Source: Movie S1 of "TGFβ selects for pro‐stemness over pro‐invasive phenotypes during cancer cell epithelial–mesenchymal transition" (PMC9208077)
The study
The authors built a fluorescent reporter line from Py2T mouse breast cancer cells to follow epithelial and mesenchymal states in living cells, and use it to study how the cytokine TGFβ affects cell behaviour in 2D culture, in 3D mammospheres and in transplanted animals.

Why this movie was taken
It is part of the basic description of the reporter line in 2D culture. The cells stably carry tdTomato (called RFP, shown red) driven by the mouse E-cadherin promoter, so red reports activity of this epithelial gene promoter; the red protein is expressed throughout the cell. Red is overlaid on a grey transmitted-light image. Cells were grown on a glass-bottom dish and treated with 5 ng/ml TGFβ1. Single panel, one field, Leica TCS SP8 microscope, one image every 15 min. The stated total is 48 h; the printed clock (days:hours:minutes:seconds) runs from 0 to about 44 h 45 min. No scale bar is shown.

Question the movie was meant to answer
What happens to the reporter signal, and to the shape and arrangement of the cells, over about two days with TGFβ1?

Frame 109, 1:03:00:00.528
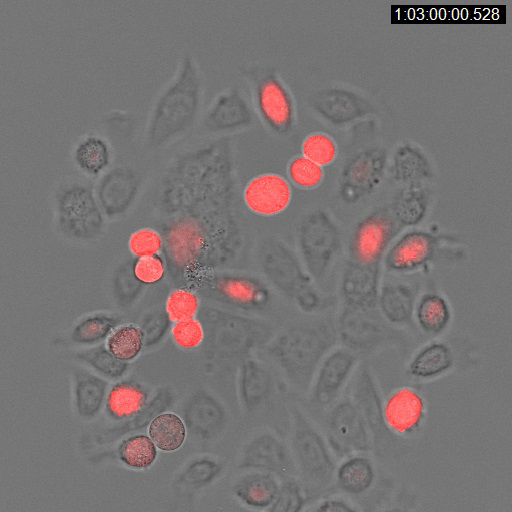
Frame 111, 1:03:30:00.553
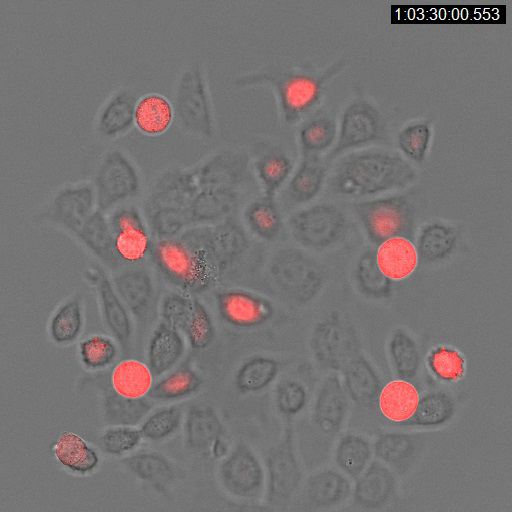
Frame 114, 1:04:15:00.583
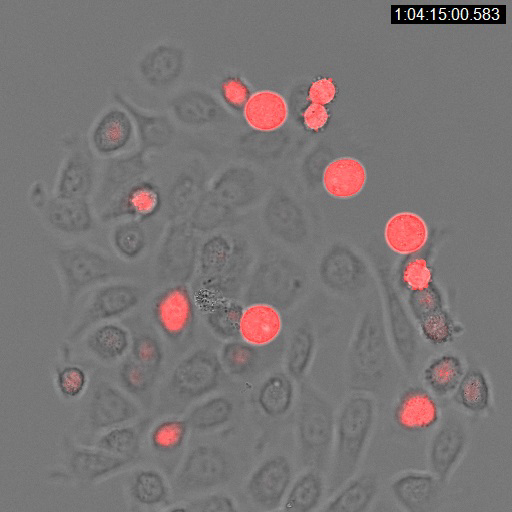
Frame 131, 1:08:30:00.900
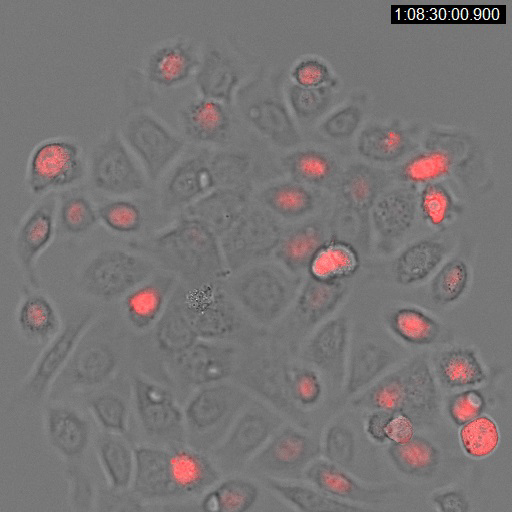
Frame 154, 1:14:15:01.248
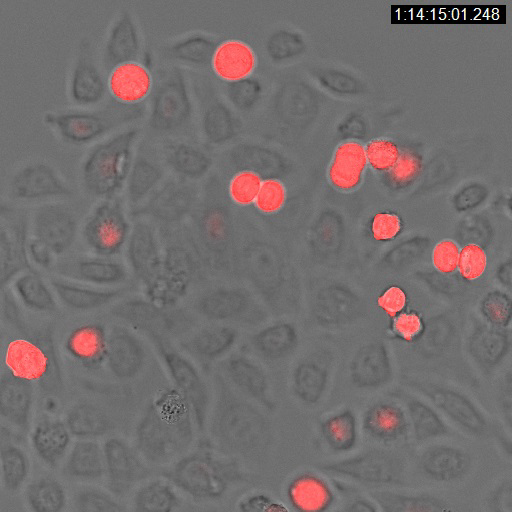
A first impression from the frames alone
A subset of cells stays strongly reporter-positive through late divisions, suggesting their E-cadherin promoter remained active under TGFβ1. Seen: after a small island has become many tens of cells, some mitotic cells and fresh daughter pairs at 26:45-28:15, 38:15 and 39:30-40:45 still look as intense as the early cells, while other round cells are faint. Established: division halves the amount of a stable protein per cell, and growth between divisions lowers its concentration unless synthesis continues. Inference: if these cells went through several growth-division cycles, carry-over alone should have dimmed them, so they probably kept making tdTomato. This could be a late- or non-responding fraction. The caveat is display saturation, since a very large starting pool could be diluted and still look maximal.

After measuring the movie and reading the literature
Some dividing cells still glow late under TGFβ
After about 40 hours of TGFβ some dividing cells still look very red while others are faint, but the display is saturated and red often depends on whether a cell has balled up, so the movie cannot tell whether the gene switch stayed on.

What could not be tested comes first. The claim that the E-cadherin promoter stayed active needs unclipped intensities, lineages followed through several divisions, or a direct measure of promoter activity. The file offers clipped colour, I did not trace lineages, and neither other movie has the right condition (0 of 2).

The observation itself holds. At about 26-29 h and 37-41 h some dividing cells are as red as the display allows beside faint ones. Of the in-focus round cells I chose by eye, 10 of 13 in frames 104-119 and 12 of 16 in frames 148-164 were bright, and the rest clearly dimmer, with similar radii. These counts describe chosen cells, not the population.

Two things limit the inference. First, red depends on cell shape. In 7 of 10 evaluable hand-picked events and 7 of 11 evaluable randomly picked ones, which overlap, red faded within about an hour as daughters flattened. That is too quick for loss of a stable protein. A thin optical section above the flat cells would explain it; this is inference. It is not the whole story: 3 of 10 and 4 of 11 stayed red, and one polygonal cell stayed bright for about 4.5 h without rounding. Second, clipping hides dilution: about 60% of pixels in two bright spheres at 16 h are at the ceiling. Also, division halves the amount of protein per cell, not its concentration, so bright daughters are no evidence of new synthesis.

One measurement favours the first reader: four early dividing cells, at 4-6 h, were no brighter than later bright ones, so I saw no dimming of the brightest cells. Continued synthesis may contribute.

The ordinary explanation is uneven reporter content early in a slow transition. The paper's blot shows RFP only modestly lower at day 1, partly lost at day 3 and lowest at day 7; E-cadherin mRNA is still about 0.4-0.6 of control at days 1-3; and untreated reporter cells are already unevenly red in Fig. S2K. By 7 days RFP loss is described as essentially complete and 92% of cells are EpCAM-low, which argues against a lasting resistant fraction, though not against a late one. The parental line shows the same slow E-cadherin decline (PMC3492491).

What remains new is small: bright and faint dividing cells side by side at 27-41 h, which the paper does not report. The practical message is that red in flat cells of Movie S1 may understate reporter content. Unclipped z-stacks with lineage tracing, or a destabilised reporter, would decide the cause.

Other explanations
1) E-cadherin promoter kept active in a late- or non-responding fraction: about 35% that it contributes. For: no dimming of the brightest round cells was detected up to frame 164; E-cadherin mRNA is still about 0.4-0.6 of control at days 1-3 in bulk. Against as a lasting fraction: the paper reports essentially complete RFP loss at 7 days and 92% of 2D cells EpCAM-low. Untested: no lineage traced, no unclipped value, no promoter measure.
2) Carry-over of long-lived tdTomato from a large starting pool. For: display clipped. Against: growth should dilute it. Not excluded, because divisions per bright lineage are unknown. Division halves amount per cell, not concentration, so bright daughters are not evidence of synthesis. tdTomato lifetime here is general knowledge; my search found no measurement.
3) Focus alone explains bright versus faint round cells: unlikely, since both have sharp outlines and similar radii, but their height in z is unmeasured.
4) Pre-existing differences (transgene copy, clonal drift): supported by uneven untreated cells; cannot be separated from 1.
5) Bleaching or a settings change: not tested directly; field red recovers by 38 h, but cell number also rises. The late fall after 41 h is unresolved (focus, cells leaving, or true loss).

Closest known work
PMC9208077 (source, opened): same line, dose and reporter; slow bulk RFP loss and incompletely transitioned cells. Differs: no single-cell or mitotic comparison in the first two days. PMC3492491 (opened by passages): parental Py2T; E-cadherin protein falls over seven days while scattering begins within one day; no live reporter. PMC4288184: seen as a search abstract only, not opened. Searches found no paper on the same late bright mitoses. What is left as new is only the single-cell picture: bright and faint dividing cells side by side at 27-41 h.

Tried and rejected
First ring detector gave no output; replaced. Strict filter gave 67 mixed candidates; hand choice used instead. Frame-1 local clipping was uniform (medians 0.51-0.54) and cannot show starting differences. Counting bright round blobs over time (114 detections, repeats not merged) gave no clean division waves. One hand-placed position at frame 62 missed its cell (1.7) and was dropped. Simple tracks jump to neighbours: after frame 116 in the frame-114 event, so that part is not used. Expected early-to-late dimming of the brightest dividing cells was not found. A height-only account was weakened by 3 of 10 and 4 of 11 events that stay red. No duplicated frames. Lineage tracing through several cycles was not attempted: cells move far between 15-min frames.

